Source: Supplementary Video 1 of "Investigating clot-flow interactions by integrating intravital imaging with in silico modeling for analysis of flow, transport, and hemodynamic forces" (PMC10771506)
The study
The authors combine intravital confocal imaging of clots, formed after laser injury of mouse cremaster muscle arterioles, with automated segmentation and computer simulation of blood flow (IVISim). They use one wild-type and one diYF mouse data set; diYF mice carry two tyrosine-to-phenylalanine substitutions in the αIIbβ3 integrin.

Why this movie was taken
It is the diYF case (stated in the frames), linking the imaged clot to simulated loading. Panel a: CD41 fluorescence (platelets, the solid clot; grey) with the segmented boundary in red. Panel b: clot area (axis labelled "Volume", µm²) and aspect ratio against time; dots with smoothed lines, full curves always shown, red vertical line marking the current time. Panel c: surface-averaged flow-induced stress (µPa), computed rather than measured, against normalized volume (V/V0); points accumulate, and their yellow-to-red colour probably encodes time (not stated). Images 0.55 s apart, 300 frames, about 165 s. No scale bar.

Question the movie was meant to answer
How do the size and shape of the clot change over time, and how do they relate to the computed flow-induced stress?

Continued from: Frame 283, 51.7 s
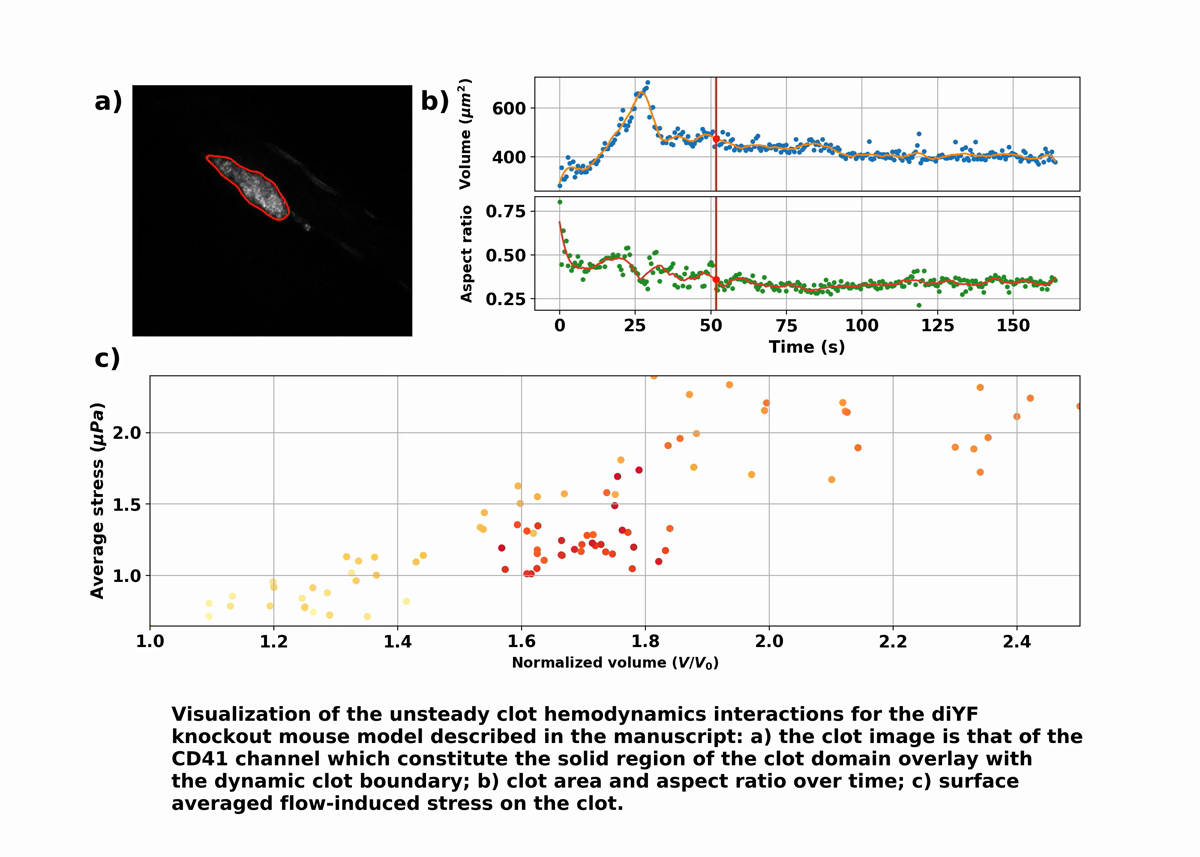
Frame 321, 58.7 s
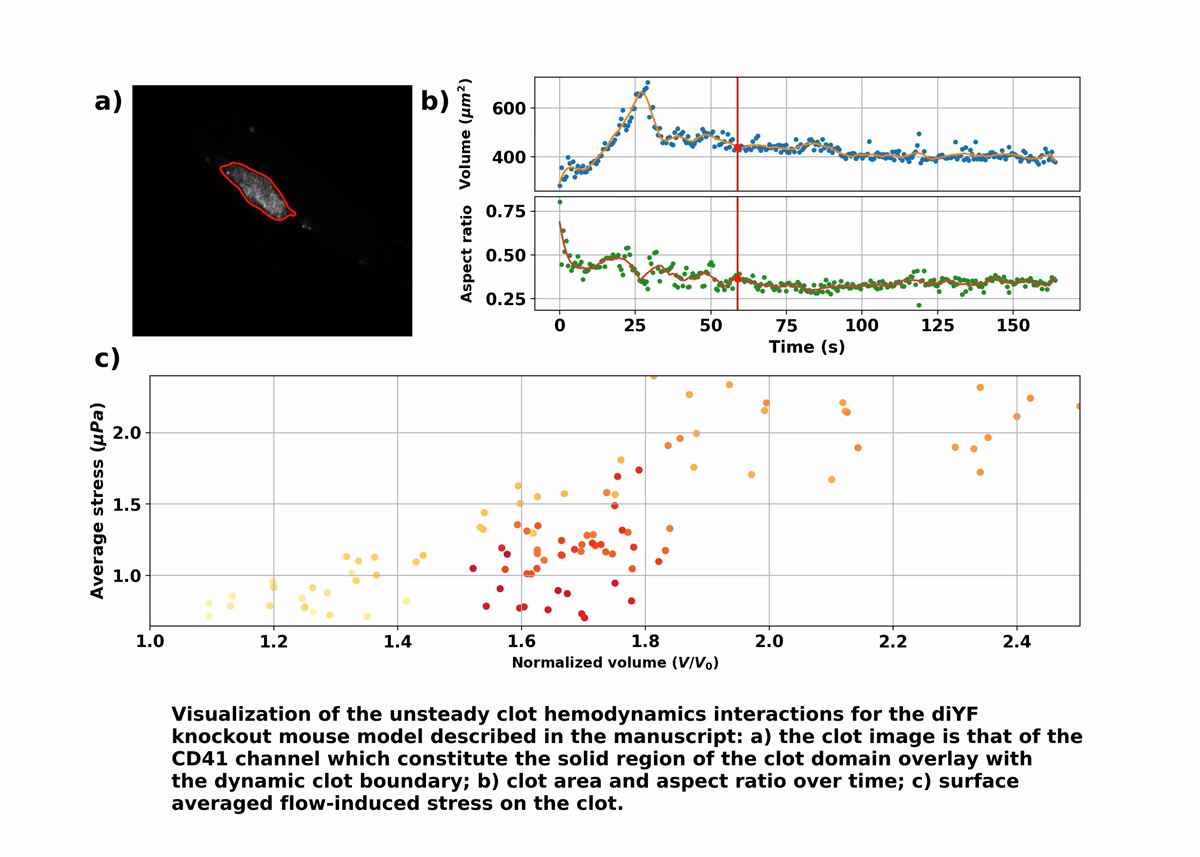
The plug's core stays anchored while its tapered end loses small pieces: smoothed area slips from about 475 to 440 µm². The narrow taper persists until about 55 s, then shortens to a blunter shoulder by 58.7 s. CD41-positive specks appear just beyond it at 55 s, and the outermost moves steadily away from the plug, covering about 8 µm in under 3 s. At about 3 µm/s it is far too slow to be a free platelet, so flow is probably dragging a weakly bonded piece along the wall. This is the second time material has crept outward at this end, which favours it being downstream. Other specks stay nearer the plug. At the other end the small clump keeps its place throughout, supporting tethering, while a lobe reaches toward it at 55.4 s and a nub at 58.7 s.

Computed stress drops to about 0.7–0.95 µPa across 1.54–1.78 V₀ while the end is tapered and shedding, then recovers to 1.05–1.15 µPa near 1.52–1.58 V₀ as it blunts. A thin end in slow near-wall flow probably lowers the surface average. This strengthens the case for shape, although such rapid swings at similar size also show how sensitive the computed load is to uncertain edges.

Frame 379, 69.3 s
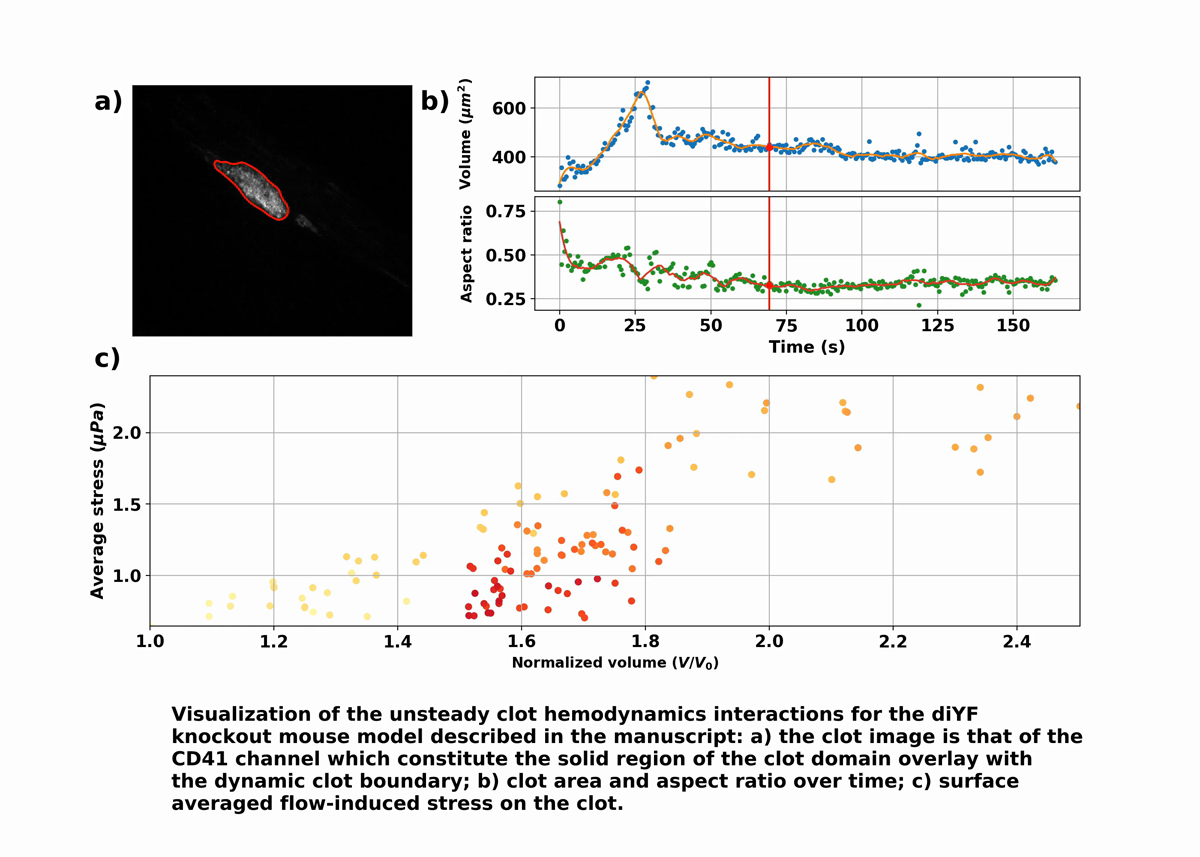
The plug has entered its quietest phase so far: platelet gain and loss nearly cancel, and the anchored body settles into a slimmer form. Smoothed area stays near 435–450 µm², while the aspect ratio eases from about 0.36 to 0.33. The nub is gone by 60.5 s, leaving that end mostly blunt, and the shoulder at the opposite end draws out again into a modest taper. The core therefore holds without obvious contraction, although area alone cannot show how tightly its platelets are packed.

The clump beyond the blunt end keeps its place until about 64.5 s, fades for about two seconds, and from 67 s a small bright spot shows at the same point. The platelets there are probably held by one anchor on the wall. The larger patch around it at 69.3 s is probably more platelets, caught briefly or passing.

Computed stress slides from about 1.05 to mostly 0.7–0.95 µPa, largely at 1.51–1.57 V₀, where the growing plug bore 1.3–1.4 µPa. Falling load at steady size again points to shape: a slender plug probably disturbs the flow less, which may help weakly consolidated diYF platelets stay attached.

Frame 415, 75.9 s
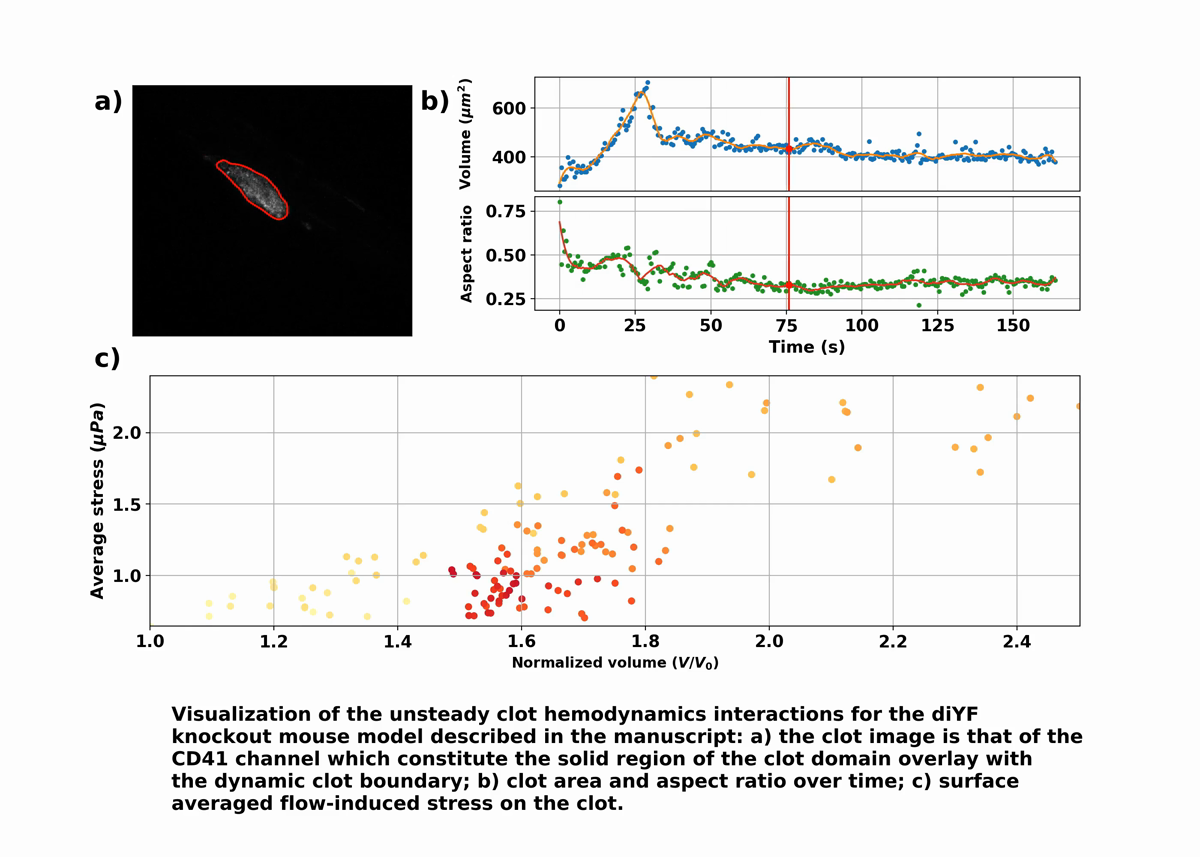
The plug holds its anchored body in near balance while platelets stream past its tethered neighbour. Smoothed area stays near 435–445 µm² and aspect ratio near 0.33, so the slim form persists with no sign of shortening.

Thin CD41-positive streaks run outward from beside the clump beyond the blunt end at 70.4 s and again at 71.5–72.2 s. The small bright spot at the clump's position stays put through these streaks, as seen at 70.4, 71.1, 71.5 and 72.6 s. The streaks are therefore probably platelets passing along the wall, or caught only briefly, rather than the clump being drawn out and carried off. The spot is faint around 74 s, then bright again from 74.8 s to 75.9 s, so the anchor outlasts whatever passes it or sticks to it. A nub briefly joins the outline on that side at 72.6 s and is gone by 73.3 s.

New computed stresses are mostly 0.8–1.05 µPa. Two of the highest, 1.0–1.04 µPa, come at the smallest recent size, about 1.49 V₀, so the downward slide has stopped and size alone still does not set the load.

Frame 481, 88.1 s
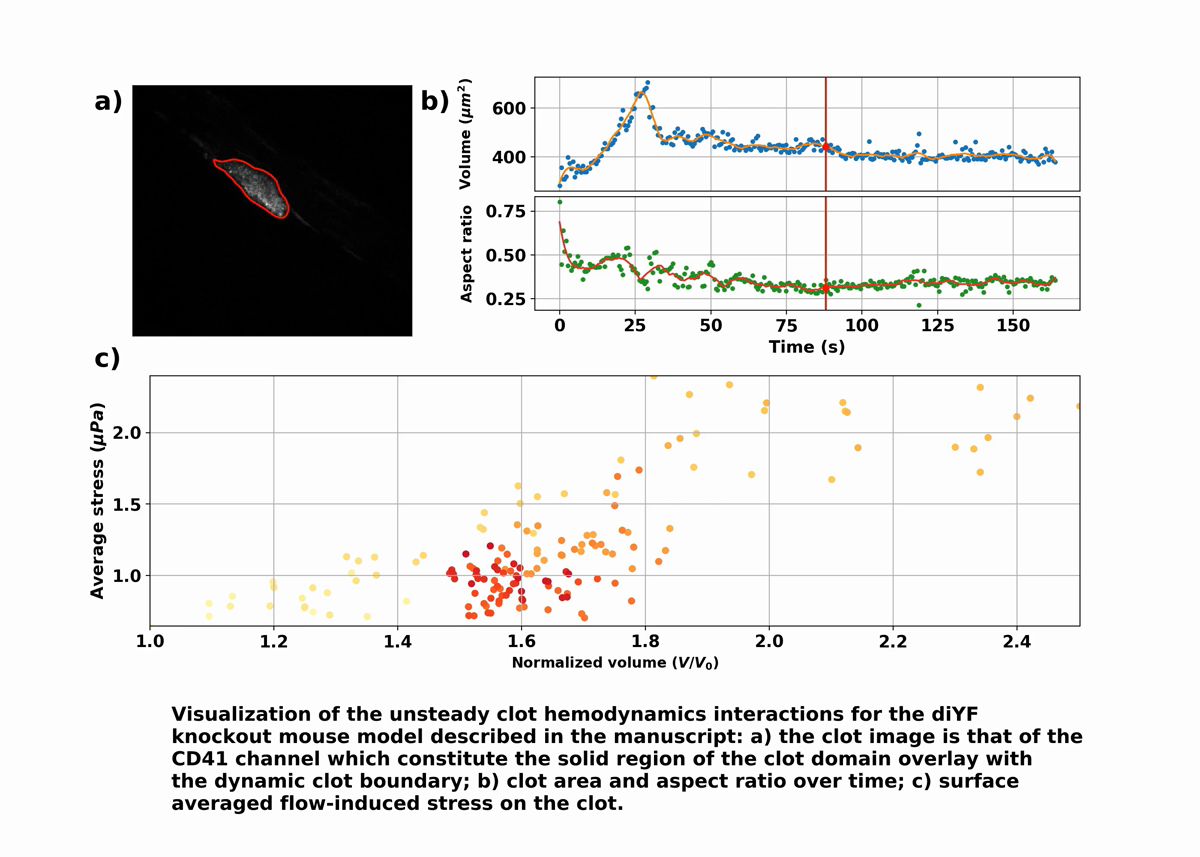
The plug's anchored core still holds, but the clump tethered beyond its blunt end is lost. The clump keeps the same place until about 82.5 s while streaks, probably passing platelets, run by. A similar clump lies about 3 µm nearer the plug at 83.3 s, and none remains there afterwards. Its anchor on the wall probably failed, after holding for roughly half a minute. A shift toward the plug before the loss would fit flow running from the blunt to the tapered end, although one image cannot settle that. The CD41 streak seen there at 88.1 s follows the vessel and is probably passing platelets.

Smoothed area rises from about 435 to 455 µm² near 85 s, then eases to about 445, while aspect ratio dips from 0.33 to about 0.30. The gain comes mainly from the tapered end, where a thin tip repeatedly joins and leaves the outline between 78 and 88 s. It is probably a sparse fringe near the detection limit.

Computed stress is mostly 0.85–1.1 µPa, including 0.85–1.0 µPa at 1.64–1.68 V₀, but the latest points reach about 1.15–1.2 µPa at only 1.51–1.55 V₀. Added thin, sparse material therefore does not raise average load.

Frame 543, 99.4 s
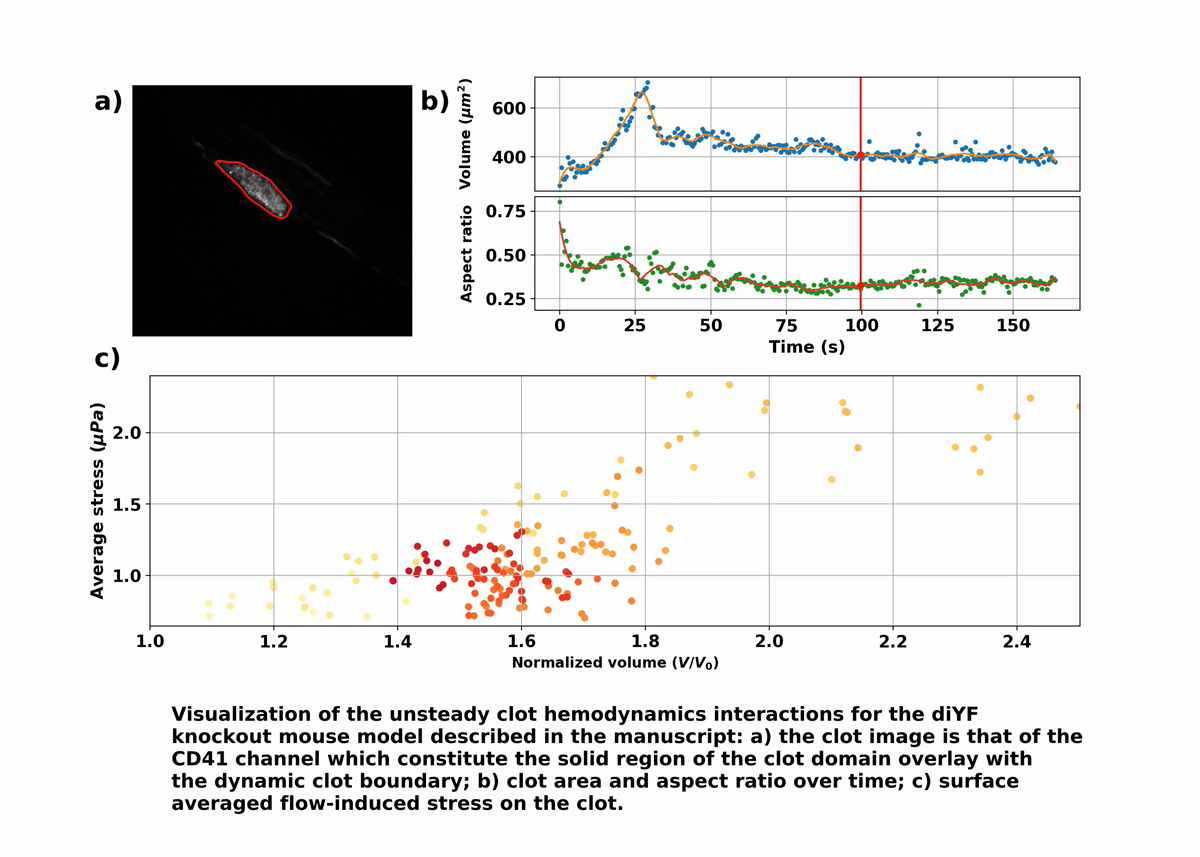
The plug sheds or draws in part of its sparse margin, then settles at a smaller size with its anchored core intact. Smoothed area slips from about 445 to 410 µm² by roughly 95 s and then levels off, a far gentler loss than the earlier collapse. The thin tip at the tapered end is longest at 88.4–89.9 s and has given way to a smoother taper by 93.7 s, while faint CD41 specks linger just beyond it until about 94 s. Weak platelet bonds at this edge probably failed, although slow contraction or dimming CD41 would also shrink the outline.

Beyond the blunt end, CD41 streaks appear at changing positions and nothing stays where the clump used to sit. They are probably passing platelets, so the lost anchor has not been replaced.

Computed stress is mostly 0.95–1.3 µPa, even at only 1.39–1.48 V₀. Losing area has therefore not lowered the average load, probably because the body facing the flow is little changed.

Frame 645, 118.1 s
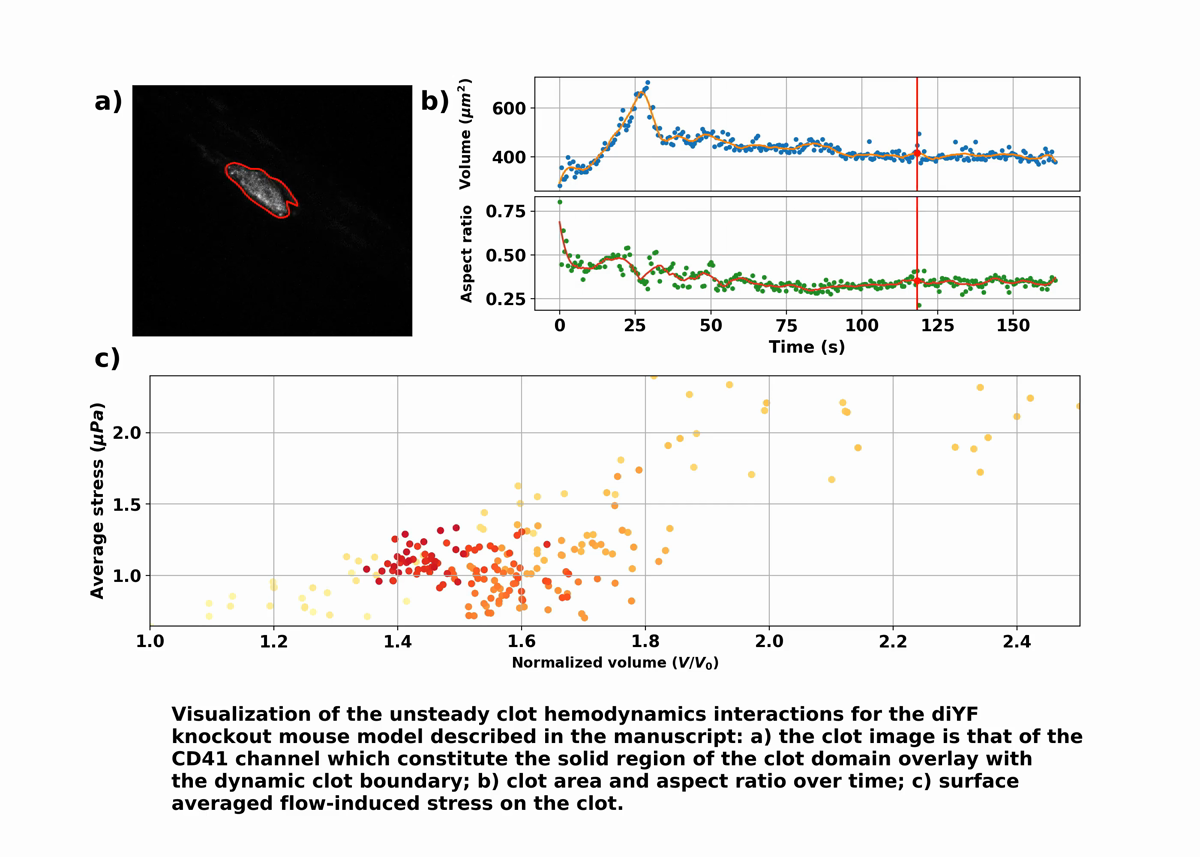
The plug's anchored core stays in balance with the flow, becoming slightly stubbier without a net loss of area. Smoothed area remains near 400–410 µm² while the aspect ratio edges up from about 0.32 to 0.35, partly because the tapered tip has become blunter by 118.1 s. Sparse platelets there probably detached or drew in, with gains elsewhere offsetting the loss; steady area gives no clear sign of whole-plug contraction.

At the blunt end, a nub with CD41 streaks beyond it at 108.8 s is gone by 111.9 s. At 118.1 s a dim, forked projection appears on the flank beside the passing streaks. Loosely caught platelets could produce it, but so could a passing platelet merged into the outline, so it is not yet evidence of new growth.

Computed stress is mostly 1.0–1.25 µPa at 1.35–1.47 V₀, with the latest values reaching about 1.3 µPa as the outline widens. Near 1.35 V₀ the remnant now overlaps the growing plug's 1.0–1.1 µPa, further evidence that current shape, rather than history, sets the load.

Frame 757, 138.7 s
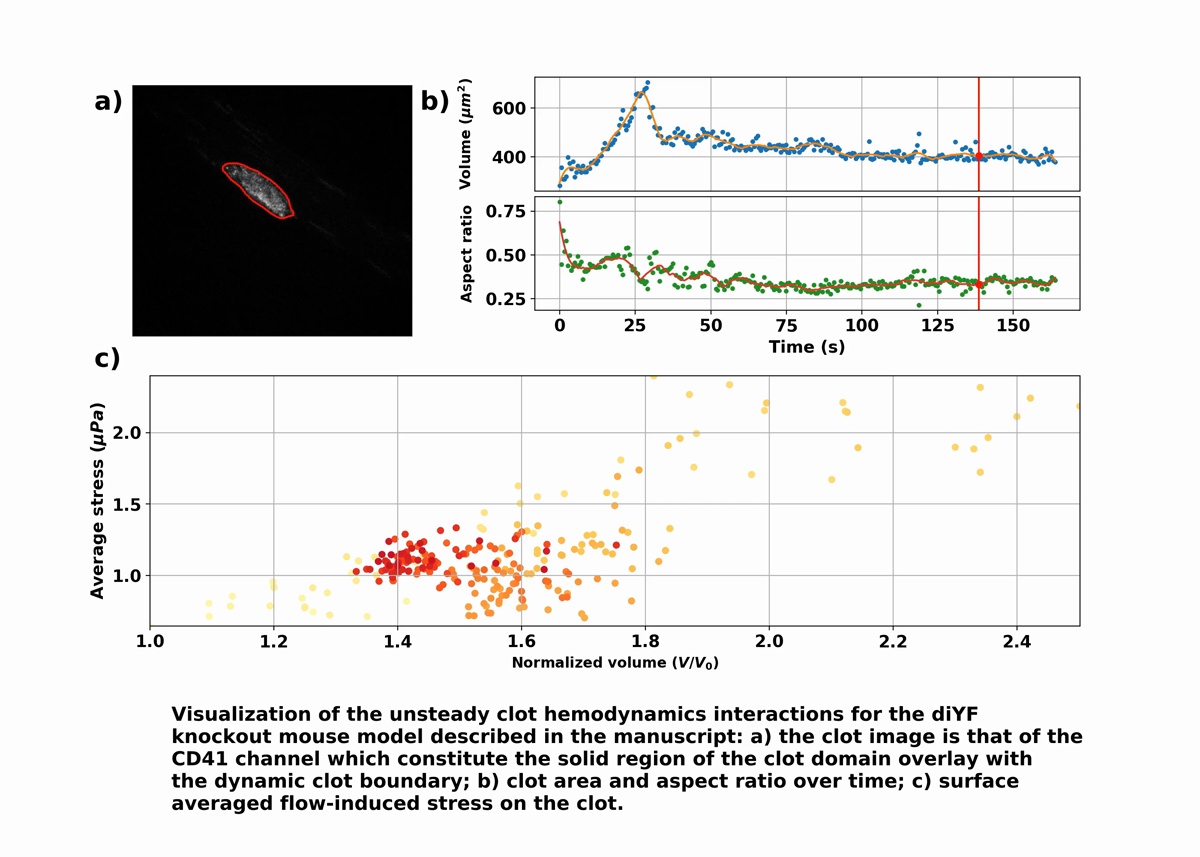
The plug's anchored core stays in near balance with the flow, while contacts at its surface are brief and add no lasting mass. Smoothed area holds near 390–415 µm² and aspect ratio near 0.33–0.36. The forked flank projection gives way at 118.8 s to a long thin tail from the blunt end, gone by 119.2 s, so loosely caught or passing platelets had merged into the outline. Bulges or spurs on the lumen-facing side follow at 120.7, 132.0, 135.7–136.1 and 137.5 s, none lasting more than about a second. CD41-bright specks gather beyond the tapered end at 132.6 s and have dispersed by about 136 s. New arrivals are probably failing to bond firmly, perhaps because soluble agonists at the surface have waned, but activation is not imaged.

Computed stress clusters at about 1.0–1.25 µPa near 1.33–1.46 V₀. The tail briefly takes the outline to about 1.75 V₀, matching the one-off area spike near 119 s, yet gives only about 1.2 µPa. Transient fringe therefore enlarges measured size without much changing average load, which the persistent body probably dominates.

